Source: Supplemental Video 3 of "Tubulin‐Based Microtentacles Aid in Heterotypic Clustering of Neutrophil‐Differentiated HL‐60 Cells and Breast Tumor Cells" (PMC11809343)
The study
The authors use HL-60 cells, a human promyelocytic leukaemia line, made to overexpress Bcl-2 and differentiated into neutrophil-like cells with 1.3% DMSO for 7 days. They study tubulin-based membrane protrusions (microtentacles) and cell behaviours such as clustering, migration and attachment, with and without the microtubule-depolymerising drug Vinorelbine.

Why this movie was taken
It is the vehicle (PBS) control for the Vinorelbine attachment test. Day 7 differentiated cells were seeded in PBS-containing medium over a fibronectin-coated 24-well plate and filmed live. Single panel, phase contrast, no fluorescent marker. The methods give 10x magnification, one image every 2 min for 24 h; the file has only about 103 distinct frames and no printed clock, so the span shown is uncertain. Scale bar 100 µm. Identification rests on the file's caption; the frames carry no treatment label.

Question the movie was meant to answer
Do vehicle-treated differentiated cells attach to fibronectin after seeding, and if so, when and how many?

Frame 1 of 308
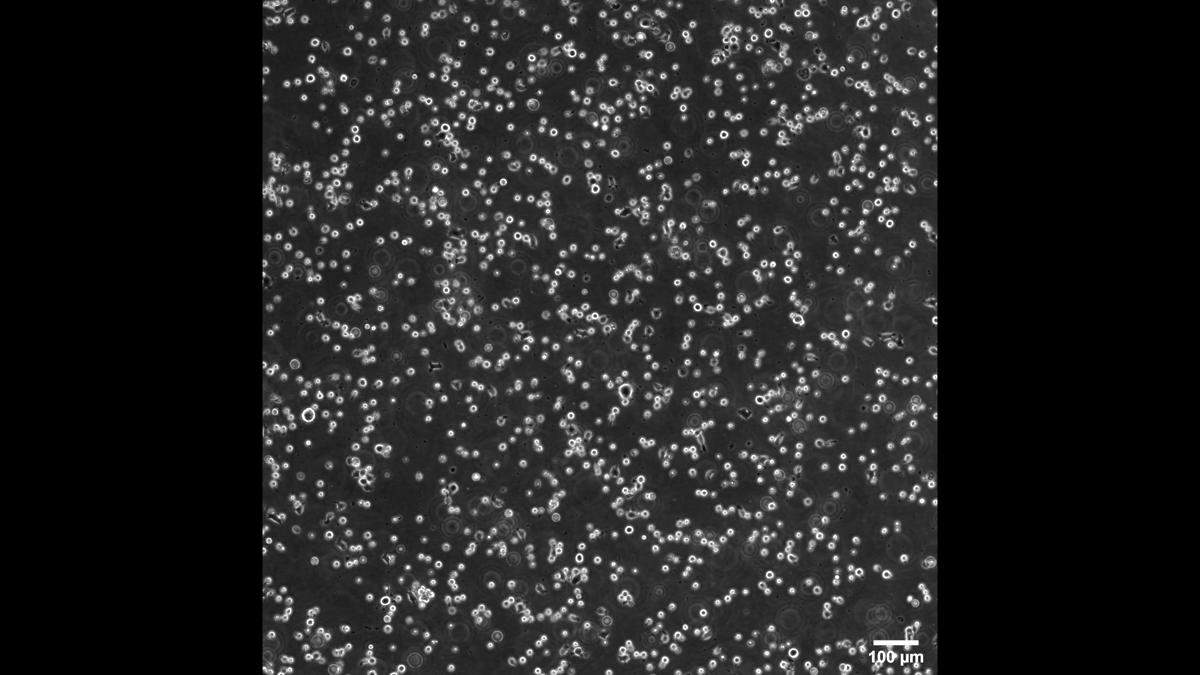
These are neutrophil-like cells: HL-60 promyelocytes that seven days of DMSO have pushed toward the granulocyte state, with overexpressed Bcl-2 probably helping them outlive the apoptosis that normally follows. In neutrophils, settling onto fibronectin lets integrins bind the matrix. Actin polymerisation then flattens the cell and drives crawling, while myosin contraction, restrained partly by microtubules, rounds the cell and pulls up its rear. Vinorelbine would remove the microtubules; this vehicle control asks how the cells attach with them intact.

At the start, most of the population has landed but not spread. Hundreds of cells are small, round and phase-bright, meaning they are still thick and nearly spherical, and a sphere may rest on fibronectin without being bound to it. Others have yet to settle, since faint concentric rings mark cells floating above the focal plane. A minority are already phase-dark, angular or elongated, as expected of cells that have thinned against the substrate, so attachment has probably begun before filming or in its first moments. Many cells touch in pairs, short chains and small clumps, which could reflect adhesion between cells or simply crowded settling. A single frame cannot separate firm adhesion from resting; spreading, or holding position while neighbours drift, would.

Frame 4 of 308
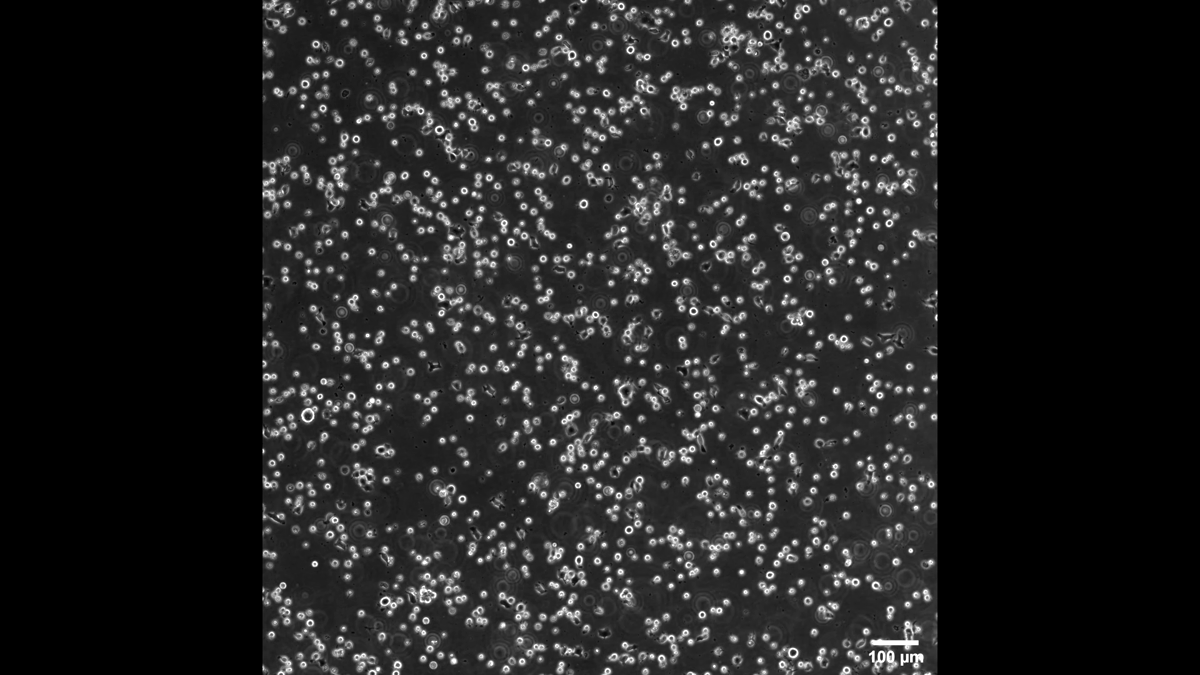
The population is now separating into anchored cells and cells that only rest on the matrix. The dark, angular cells mostly hold their places: one four-cornered cell keeps both position and outline, while many round, bright neighbours are rearranged around it. This supports reading the dark cells as attached, probably through integrins bound to fibronectin, and suggests that many round cells are not yet held firmly. Their shifts are too large to match cell by cell, so medium currents, rolling on the surface and slow crawling cannot be told apart.

Attachment is also advancing. Several more cells look dark, elongated or jagged, and one already spread cell has a broader, darker profile, as expected if actin-driven protrusion is flattening cells against the matrix. Most cells remain round, and ringed cells above the focal plane show that settling continues. Small groups persist or re-form, without clear evidence of firm cell-cell adhesion.

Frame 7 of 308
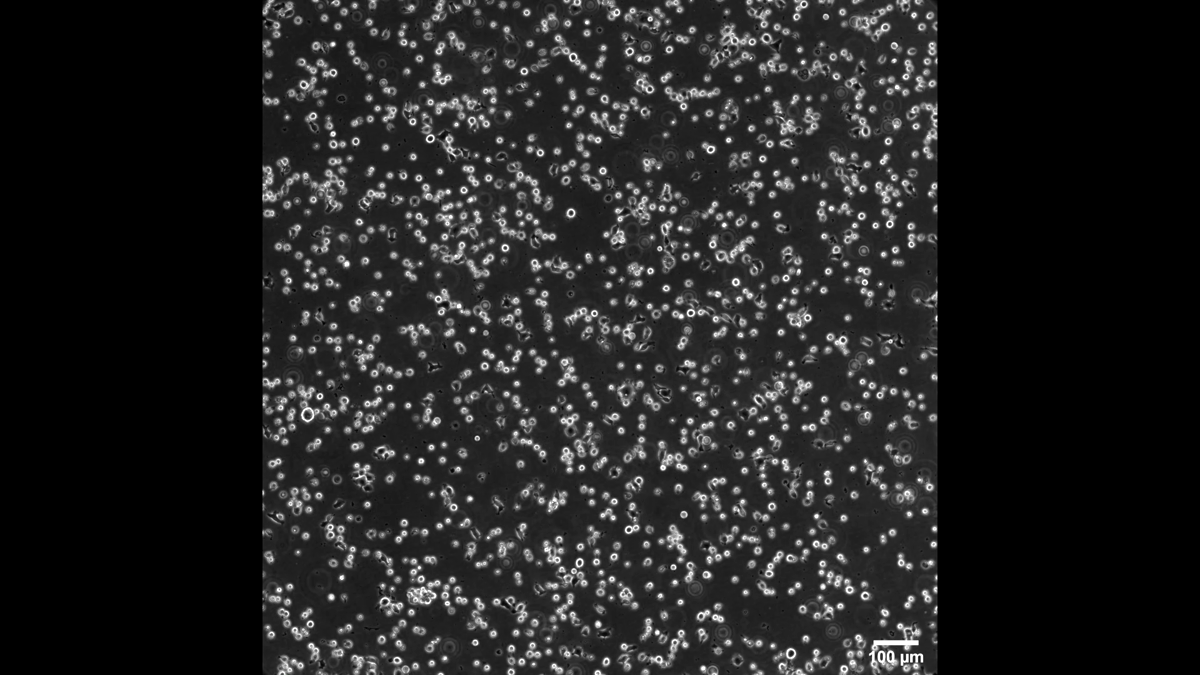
Attachment is progressing one cell at a time, and the contrast between held and loose cells is now clearer. Several conspicuously bright, round cells in one half of the field can be followed, and they shift in nearly the same direction by up to about 30 µm without elongating. This refines my earlier note: a shared direction and an unpolarised shape favour passive transport, probably by medium flow, over crawling. Other round cells, including one very large one, hardly move, so a spherical cell is not necessarily free.

Dark, angular cells stay put among the drifters. The four-cornered cell remains in place, and more cells now show dark, broadened or pointed profiles. One triangular cell has a larger dark area, consistent with actin-driven spreading stabilised by integrin binding to fibronectin. Several compact clumps also hold station, perhaps because some members are anchored. Most cells remain round, and some are still above focus, so attachment is far from complete.

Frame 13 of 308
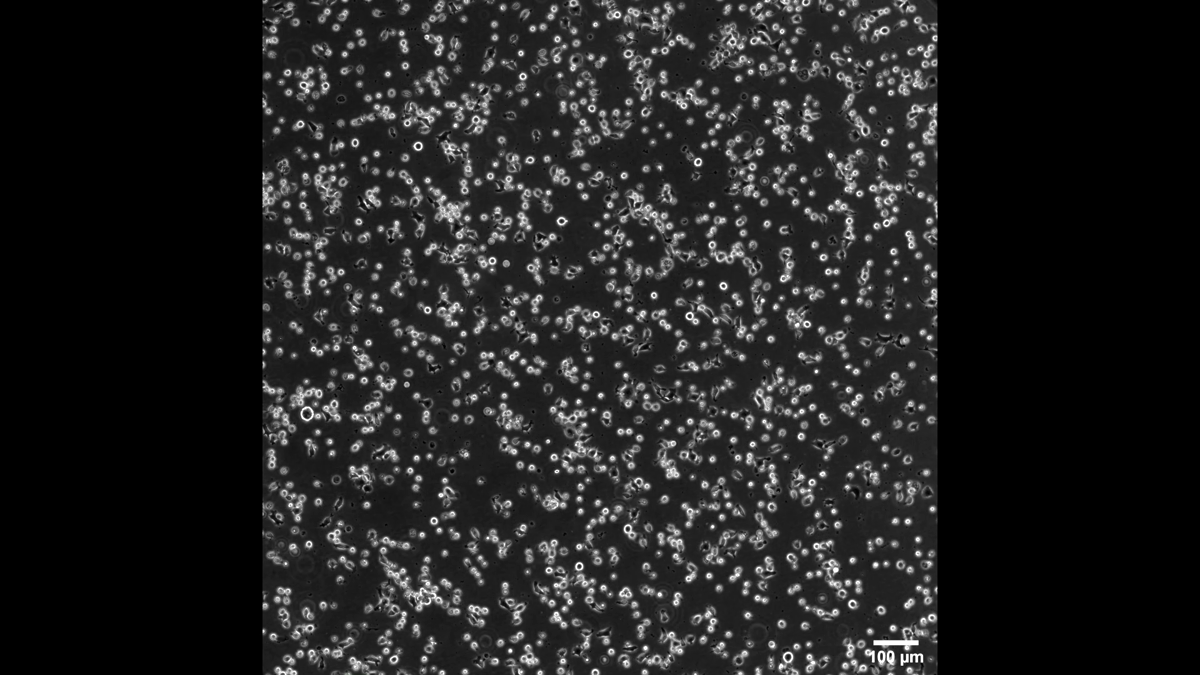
The population is moving from settling into broad attachment. Many more cells are now phase-dark and angular, several with two or more pointed corners, and they sit beside neighbours that are still round. This mix suggests each cell starts spreading on its own schedule, probably once enough integrins engage fibronectin to support actin protrusion. Fewer ringed cells remain above the focal plane, so most of the seeded cells have probably landed.

The four-cornered and triangular cells still hold position, while the brightest round cells keep drifting the same way, by roughly 25-40 µm, without polarising. That strengthens the passive-transport reading for those cells, though not for the rest.

Cells are also gathering. One loose double row of round cells gives way to a compact clump in the same place, and another cluster has lengthened, leaving clearer gaps nearby. Anchored cells may be catching drifters, or cells may be crawling together; individual tracks are too discontinuous to tell.

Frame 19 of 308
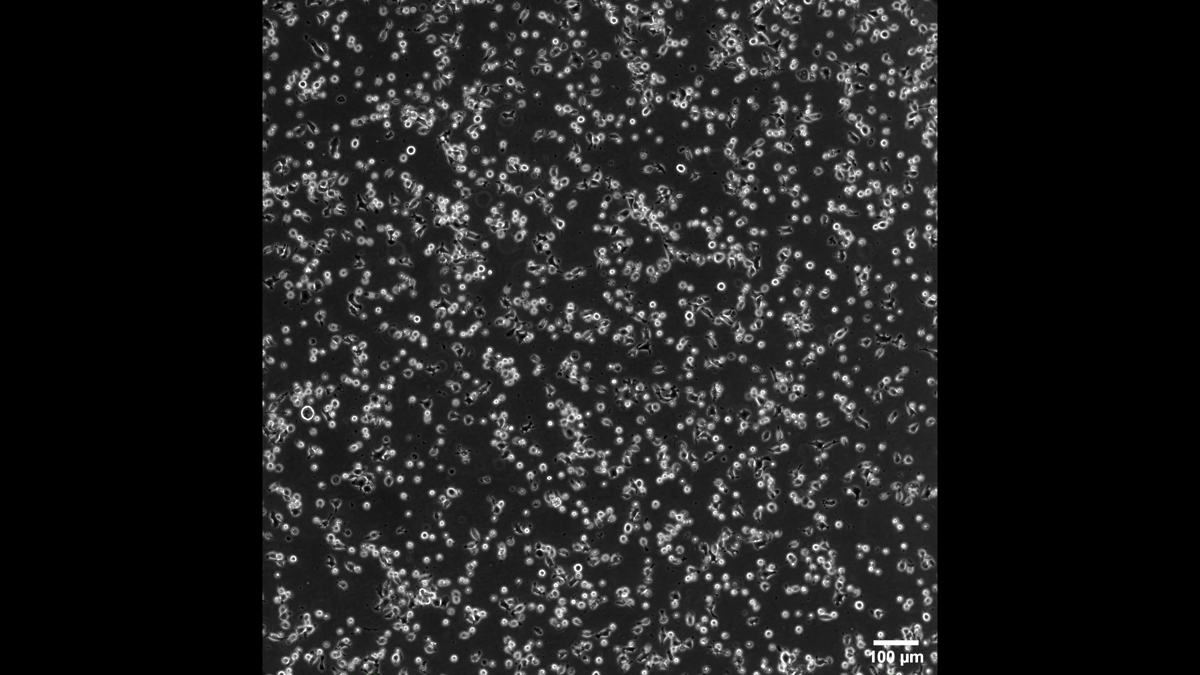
Attachment continues, and spread cells are becoming common among the round ones. The four-cornered cell still holds its place, and more cells are now dark with pointed corners or stretched shapes, including a long curved cell and several star-shaped ones. Actin protrusion and integrin engagement are probably spreading them. Several pointed ends suggest that some cells pull on more than one adhesion without settling on a single front. Whether these tips contain microtubules cannot be told from phase contrast.

Some very bright, round cells still drift the way they did before, by about 20-40 µm, but others, including the very large one, barely move. Loose cells are therefore not all equally mobile, as would be expected if some have weak contacts or sit in slower flow.

Cells also continue to gather: a loose row of round cells has become a tighter clump, and a neighbouring strand now borders an emptier patch. Crawling and capture of drifters by anchored cells both remain possible. Many cells are still round, so attachment is incomplete.

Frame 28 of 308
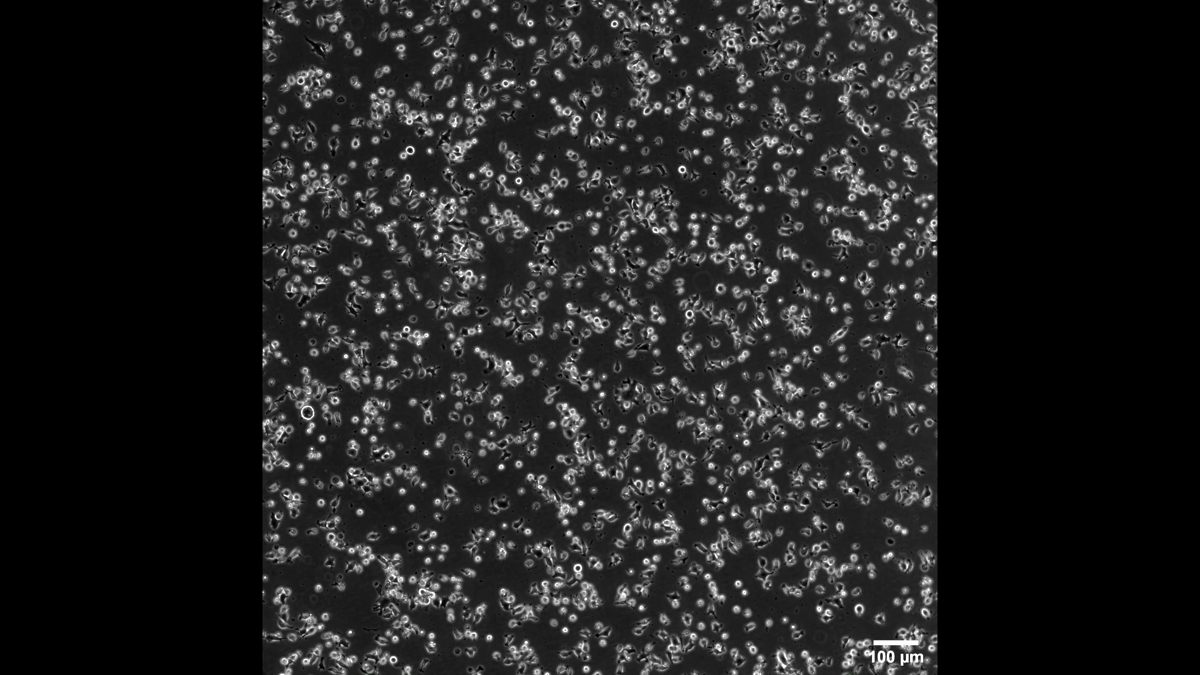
Attachment keeps advancing: more of the neutrophil-like cells have moved from resting on fibronectin to spreading over it. Dark, angular and star-shaped profiles now appear in nearly every part of the field, and some established ones have enlarged. One elongated cell near the field's edge has become broader and darker without leaving its place. This is consistent with actin protrusion pushing the membrane out while integrin adhesions hold it, though phase contrast shows neither directly.

A few bright, round cells still drift in the earlier direction, by about 30 µm, but several others, including the very large one, have moved only a few micrometres and remain spherical. These may be weakly held cells that fail to spread, perhaps poorly differentiated or unhealthy ones.

Clustering is reversible: an arc-shaped row of round cells beside an open patch has broken up, while a clump has gathered elsewhere. My earlier emphasis on gathering was therefore too one-sided, and many contacts between cells are probably transient. Many cells are still round.

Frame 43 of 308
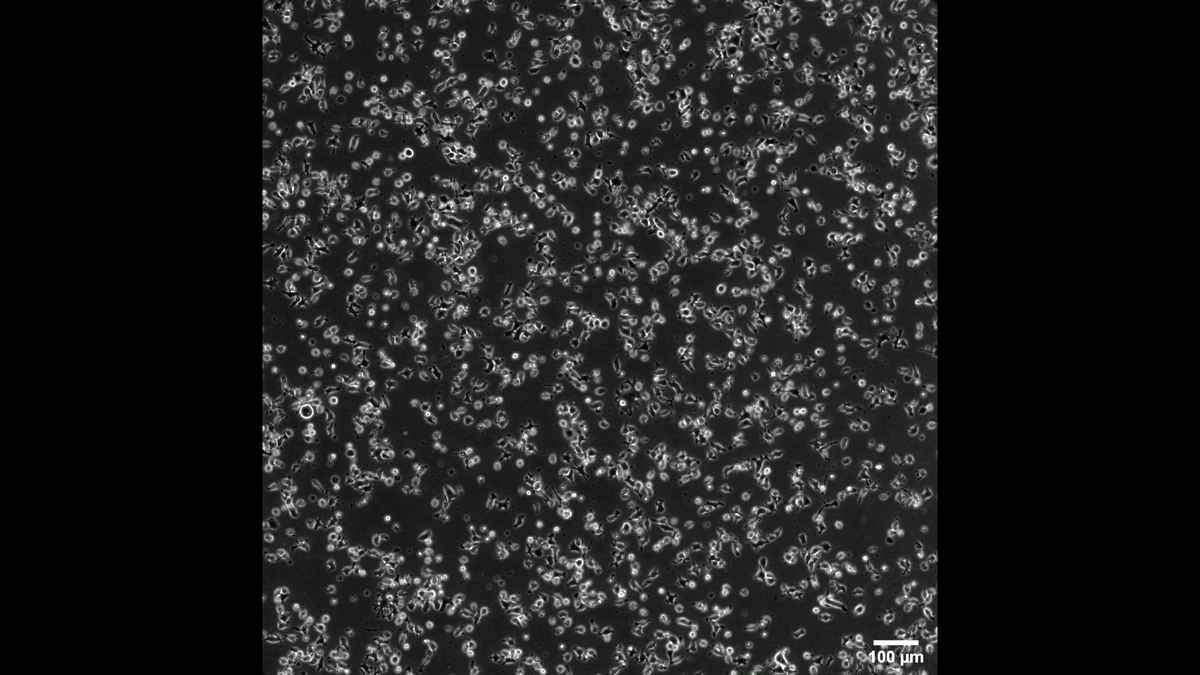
Attachment is now turning into widespread spreading: compact round cells become about a third fewer over the interval, while angular, pointed cells become at least as conspicuous. The change builds gradually, as expected if each cell separately crosses the threshold from weak contact to integrin-supported actin protrusion. A crescent-shaped cell and a triangular neighbour stay put, so their contacts outlast the rearrangement around them.

One giant cell stands apart. In the lower half it lies flat as a dark star roughly 70 µm across, its radial spokes reaching out between small cells. It is probably one very large, perhaps macrophage-like or multinucleate cell gripping fibronectin at many arm tips, although a rosette of several cells is possible. A small round cell perched on it becomes brilliantly bright and stays so, while other intensely bright spheres become rarer. The very large sphere remains unspread, so size alone does not decide whether a cell flattens.

Cells also form more branching groups with wider gaps between them, while an older clump keeps its place. Anchored cells probably stabilise such groups, but crawling and capture of loose cells remain unresolved, as does direct cell-cell adhesion.

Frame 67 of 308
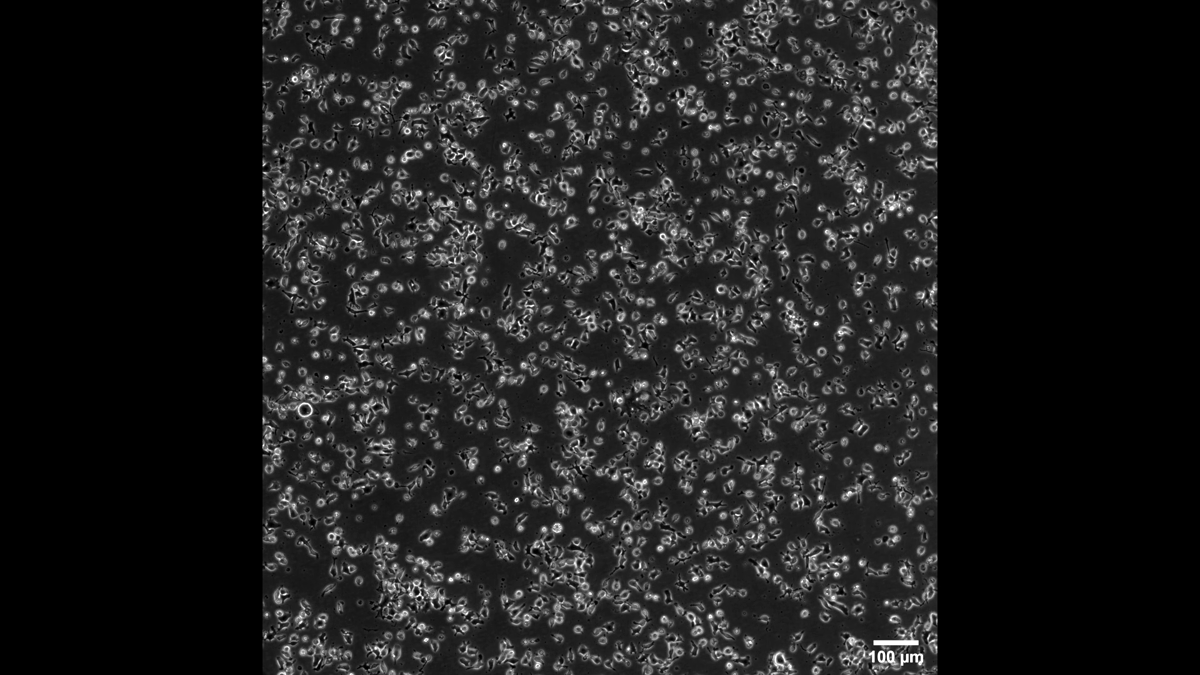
The cells are consolidating their hold on fibronectin: compact round cells become about another third fewer, with no sudden step, and successive images look more alike than before. Fewer cells therefore shift between images, as expected when adhesions take over from loose contact. One bright sphere in the upper half holds its place for most of the interval, then dims and lengthens late, as expected if its integrin contacts finally support actin-driven flattening. A triangular profile and its paired neighbour stay put while their outlines shift, so anchored cells probably keep remodelling their edges.

The giant star-shaped cell in the lower half stays where it is while its spokes lengthen and shift, and a small, bright round cell remains perched on it.

The large clump in the lower half persists and looks denser. Spread cells in it may anchor the group, but recruitment by crawling, drift and direct cell-cell adhesion remain unresolved.

Some cells still fail to spread: the very large sphere hardly moves, and a knobbly bright one shifts by about 30 µm, perhaps blebbing.

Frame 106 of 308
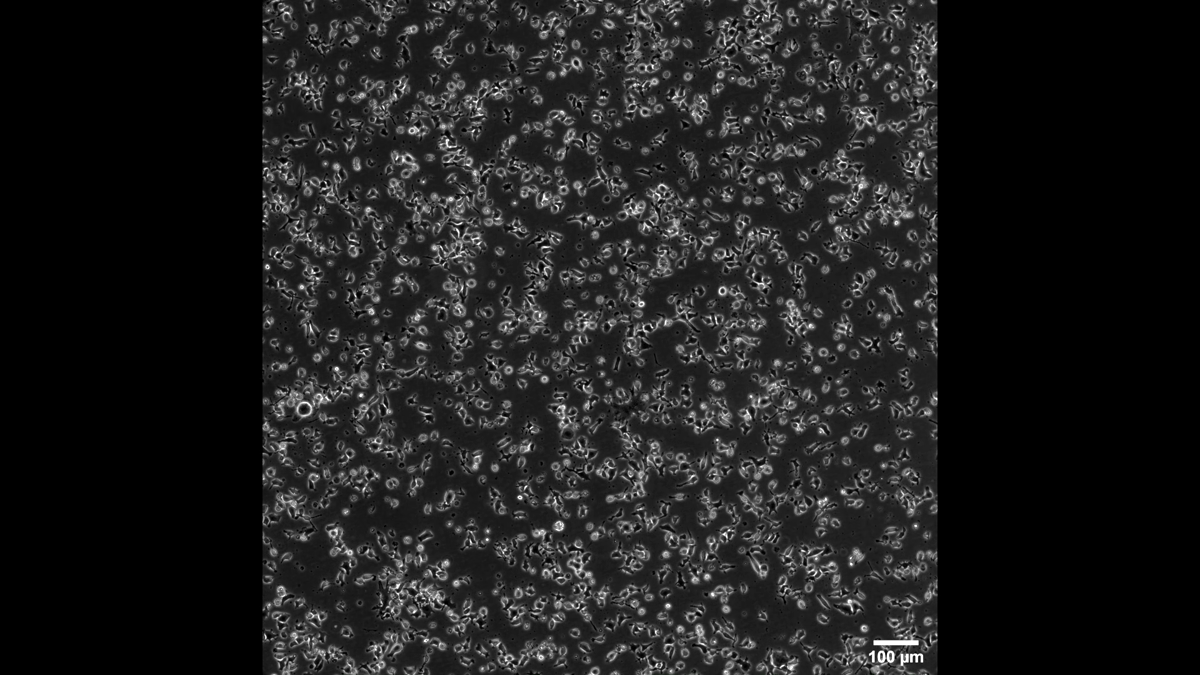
The neutrophil-like population reaches its quietest stretch, holding fibronectin with little exchange while further cells still flatten. Successive images resemble each other more than at any earlier time, so most cells move no more than a small fraction of their own width between images. Compact round cells still fall by over two-fifths, with no sudden step, so spreading continues after cells have stopped drifting. In the upper half, two star-shaped cells keep their positions throughout; anchorage lasts, probably because integrin contacts turn over without all letting go at once. Some oval and pointed neighbours still change shape, pair up and separate, as expected from slow local crawling.

The giant spoked cell in the lower half spreads into a thinner, more diffuse patch among its neighbours. The very large sphere and the knobbly bright cell both stay put without flattening: remaining in place does not require spreading.

The dense clump in the lower half looks looser by the end, so its earlier tightening was not a one-way process. Open patches persist nearby, and crowding is about as uneven as at the start of the interval.

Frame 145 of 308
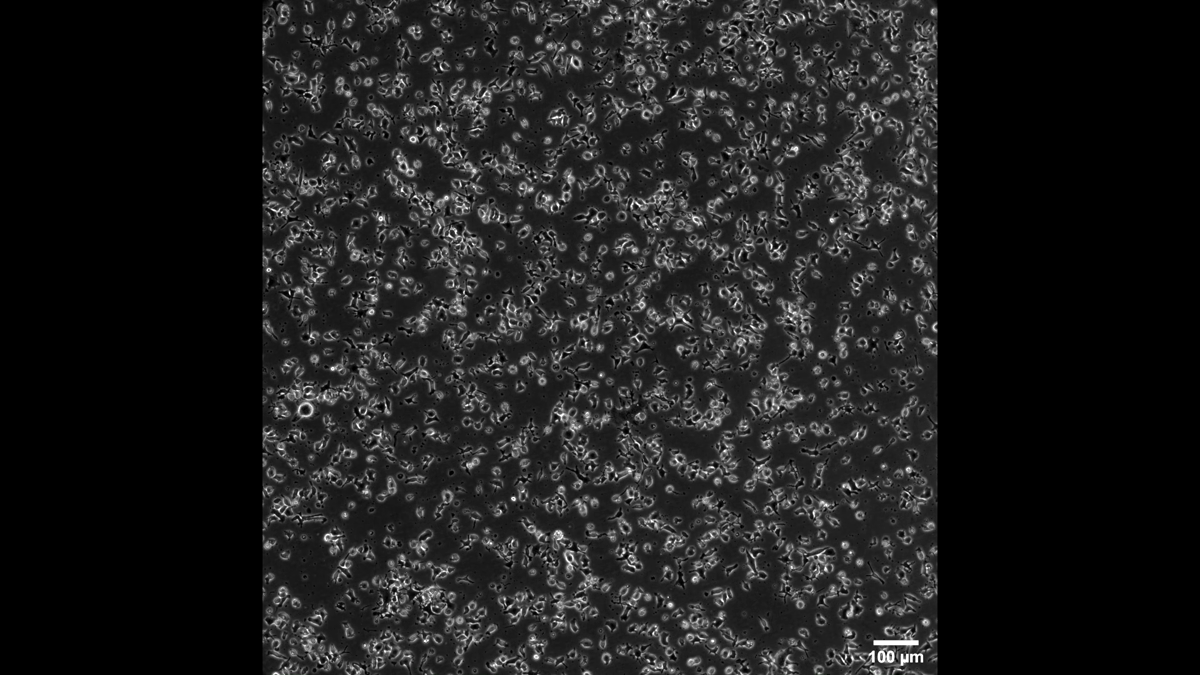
The culture now looks close to a spreading plateau: most neutrophil-like cells are gripping fibronectin and reworking their shape, with only a small further fall in compact round cells. Movement, however, is starting to pick up, since successive images become slightly less alike. Attached cells are probably beginning to crawl or pull at their contacts more, which adhesion turnover would allow.

In the lower half, a triangular cell holds its place throughout while its corners lengthen and its outline alternately narrows and broadens. The star-shaped cell near the field's edge also stays put. Such cells probably pair actin-driven protrusion with myosin pulling against several adhesions, renewing contacts without releasing all of them. A long, dark, branched profile becomes clearer partway through and then persists, so some spreading continues.

Around these anchors, smaller oval and pointed cells keep exchanging neighbours. Groups reshape while an open patch remains, consistent with local crawling and transient contacts more than steady aggregation.

The very large sphere still does not spread. The knobbly cell creeps by about 20 µm without flattening, so its hold is probably weak. A few bright, round cells remain, so attachment is widespread but not universal.

